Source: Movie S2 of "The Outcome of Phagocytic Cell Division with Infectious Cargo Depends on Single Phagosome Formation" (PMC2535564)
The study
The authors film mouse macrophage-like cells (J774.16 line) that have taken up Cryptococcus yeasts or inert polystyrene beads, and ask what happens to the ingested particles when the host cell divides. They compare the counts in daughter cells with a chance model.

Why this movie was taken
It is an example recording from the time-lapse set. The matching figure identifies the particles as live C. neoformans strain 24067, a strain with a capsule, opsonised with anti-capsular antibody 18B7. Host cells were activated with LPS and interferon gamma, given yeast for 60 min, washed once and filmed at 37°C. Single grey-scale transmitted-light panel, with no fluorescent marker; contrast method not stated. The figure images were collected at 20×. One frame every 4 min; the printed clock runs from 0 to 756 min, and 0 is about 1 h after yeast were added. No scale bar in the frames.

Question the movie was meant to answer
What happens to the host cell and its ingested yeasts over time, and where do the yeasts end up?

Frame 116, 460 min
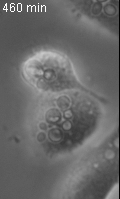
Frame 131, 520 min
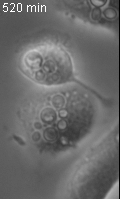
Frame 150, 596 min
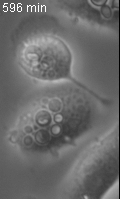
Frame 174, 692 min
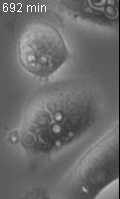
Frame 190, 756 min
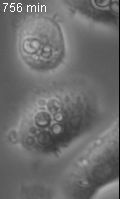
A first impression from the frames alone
A dark speck beside one large ring widens into a small pale ring, then stops growing: possible intracellular bud. Seen: a dark point against the uppermost ring at about 496-540 min is a small pale ring by about 580-596 min. It is clear at 624-668 min, about the same size at 756 min, and always attached at the same place. Established: C. neoformans can bud inside macrophages. Inference: it could be a bud that grew and stalled in an LPS/IFN-gamma-activated host, which would be direct evidence of a live yeast after host division. It could also be a new vacuole or a blister of the phagosome. It fades with its neighbour when focus drifts, so focus may explain part of the change but not the fixed attachment.

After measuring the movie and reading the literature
A swallowed yeast probably grows one slow bud
Inside one of two newly divided mouse macrophages, a small round body appears on the edge of one of seven swallowed yeast-like rings, widens over about two and a half hours, slows markedly and stays attached until the film ends, most likely a yeast bud, though a host vesicle cannot be excluded.

No wall dye, z-stack or unactivated host exists for this film, so what follows is one probable case.

A macrophage that has swallowed yeasts divides at about 204 min, and most of the yeasts go to one daughter. The claim was that, hours later, a dark speck on one large ring became a small ring and then stopped growing, perhaps a bud.

The change is real, on 1 of 7 rings. I followed the ring from frame 103 to 190 and measured beside it only when the ring itself was sharp. Nothing is there in the in-focus frames before 117; a dark point appears at frames 118-119, 468-472 min. Its rim radius rises from 2.0 to 4.0 pixels by about 624 min. The correlation with time is 0.95, unchanged in the 27 best-focused frames, and size does not follow focus. The body keeps one place on the ring, its inner edge held while its outer edge moves out. The same test round all seven rings found this growth in one sector of 63.

That geometry is what a bud does, and the yeasts are stated to be live. Attached small bodies also occur in 2 of 3 other films, by eye. I put a bud at about 72%.

A host vesicle remains the main rival. The body starts like other dark bodies, its inside becomes paler, and no neck is resolved. Others in the same cell look alike in single frames, and two persist through 44 and 49 of 52 good frames, so persistence proves nothing. None of the eight longest tracks grew steadily; growth and attachment together are what single this one out.

'Stops growing' goes too far. The coarse fit is flat after 624 min, but the finer rim measure creeps from 4.1 to 4.55 pixels. A finished daughter that stays attached would look the same, and nothing here links the slow-down to LPS, interferon or host division.

The passages I read of the source paper do not describe this event; Fig 2B contains it, unmarked. The biology is established: yeasts replicate inside mouse macrophages, bud every 2-3 h in human monocytes, and first bud mostly at 4-6 h in similarly primed macrophages (PMC6021110). What is added is one growth curve of one probable, late bud. A stalled bud would be more interesting, but one example cannot support it.

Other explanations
1. Host vesicle or polysaccharide-filled vesicle docked on the phagosome and swelling: about 18%. FOR: it begins as a dark dot like others in the cell; dark bodies in the right half score nearly as high on the same metric (mean 9.7 against 11.5, fitted radius 3.7 px), so one frame cannot tell them apart; and some persist for most of the period (49 and 44 of 52 good frames), so persistence alone is no argument. AGAINST: none of the 8 longest tracks grew steadily (rho -0.38 to 0.57), and the three longest shifted by about 6-10 px relative to the ring, while the candidate stayed on its rim. These tracks may switch between nearby bodies, so this is moderate evidence. The large step size in a check came partly from the detector switching objects and is not used.

2. Blister or extension of the phagosome membrane: about 7%. FOR: pale interior, bright junctions. AGAINST: starts dark and compact, stays round, ends about 0.6 of the parent's rim radius.

3. Focus drift revealing an object that was always there: about 2%. AGAINST: in-focus absence at f108-116 and focus-matched growth.

4. The cleft spot rolling round the ring: about 1%. AGAINST: cleft spot and small ring are both visible from about f142, though continuity across f113-117 is not resolved.

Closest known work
Nearest: PMC6021110 (passages read). 24 h films of C. neoformans H99 in LPS/IFN-gamma-primed bone-marrow macrophages; 39.6% of wild-type yeasts replicate, first budding peaks 4-6 h after uptake. Same: bud timing inside activated mouse macrophages. Left as new here: one growth curve of one probable bud (strain 24067, J774.16, after host division), with a slow-down.

PMC2670303 (passages read): H99 in human monocytes, same laboratory; budding every 2-3 h. Differs: human cells, no slow-down in the passages read.

PMC1988836 (passages read): same laboratory, mouse macrophages, strains including 24067; all strains replicate inside unless heat-killed; also massive vacuoles after extrusion and polysaccharide vesicles, which feed the vesicle rival.

PMC7957021 (passages read): bud ultrastructure; no intracellular growth curve in the passages read.

PMC11908158 (only abstract available): calcineurin controls septation and budding at high temperature in C. deneoformans; relevant only if 24067 belongs there (recalled, not checked).

PMC11972076 (passages read): C. deneoformans B3501 grows like H99 at 37 C, which weakens a simple heat explanation, though mean survival at 37 C across its strains was lower.

PMC7698691 (search hit only): LPS-stimulated RAW 264.7 cells with C. gattii; not opened.

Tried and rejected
Detector 1 searched 150-240 deg and jumped to the cleft spot at about 170 deg; its constant radius of 2.5 px is an error, not evidence of no growth. Restricting the angle to 192-232 deg fixed this; overlays were checked by eye.
Frames 180, 181, 183, 184 and 186-188 gave weak scores and false radii of 2-2.5 px because of defocus and were excluded by score >=8.5.
Neighbour bright-yeast size as a control was noisy (4.8-6.0 px, rho 0.35, p=0.016 upward) and is not used; the parent ring's rim is the control, and it had a slight downward trend (rho -0.52).
Right-hand vesicle comparison by best disc per frame was replaced by single-body tracks, which removed my earlier claim that such bodies do not persist.
Sector test on all 7 rings: some sectors contain neighbouring yeasts, so only steady growth was counted.
The neighbouring cell at the top right has paired yeasts cut by the frame edge; not counted.
Micrometre calibration abandoned.
Seven literature searches found no single intracellular bud's growth curve or stall; openly licensed papers only.

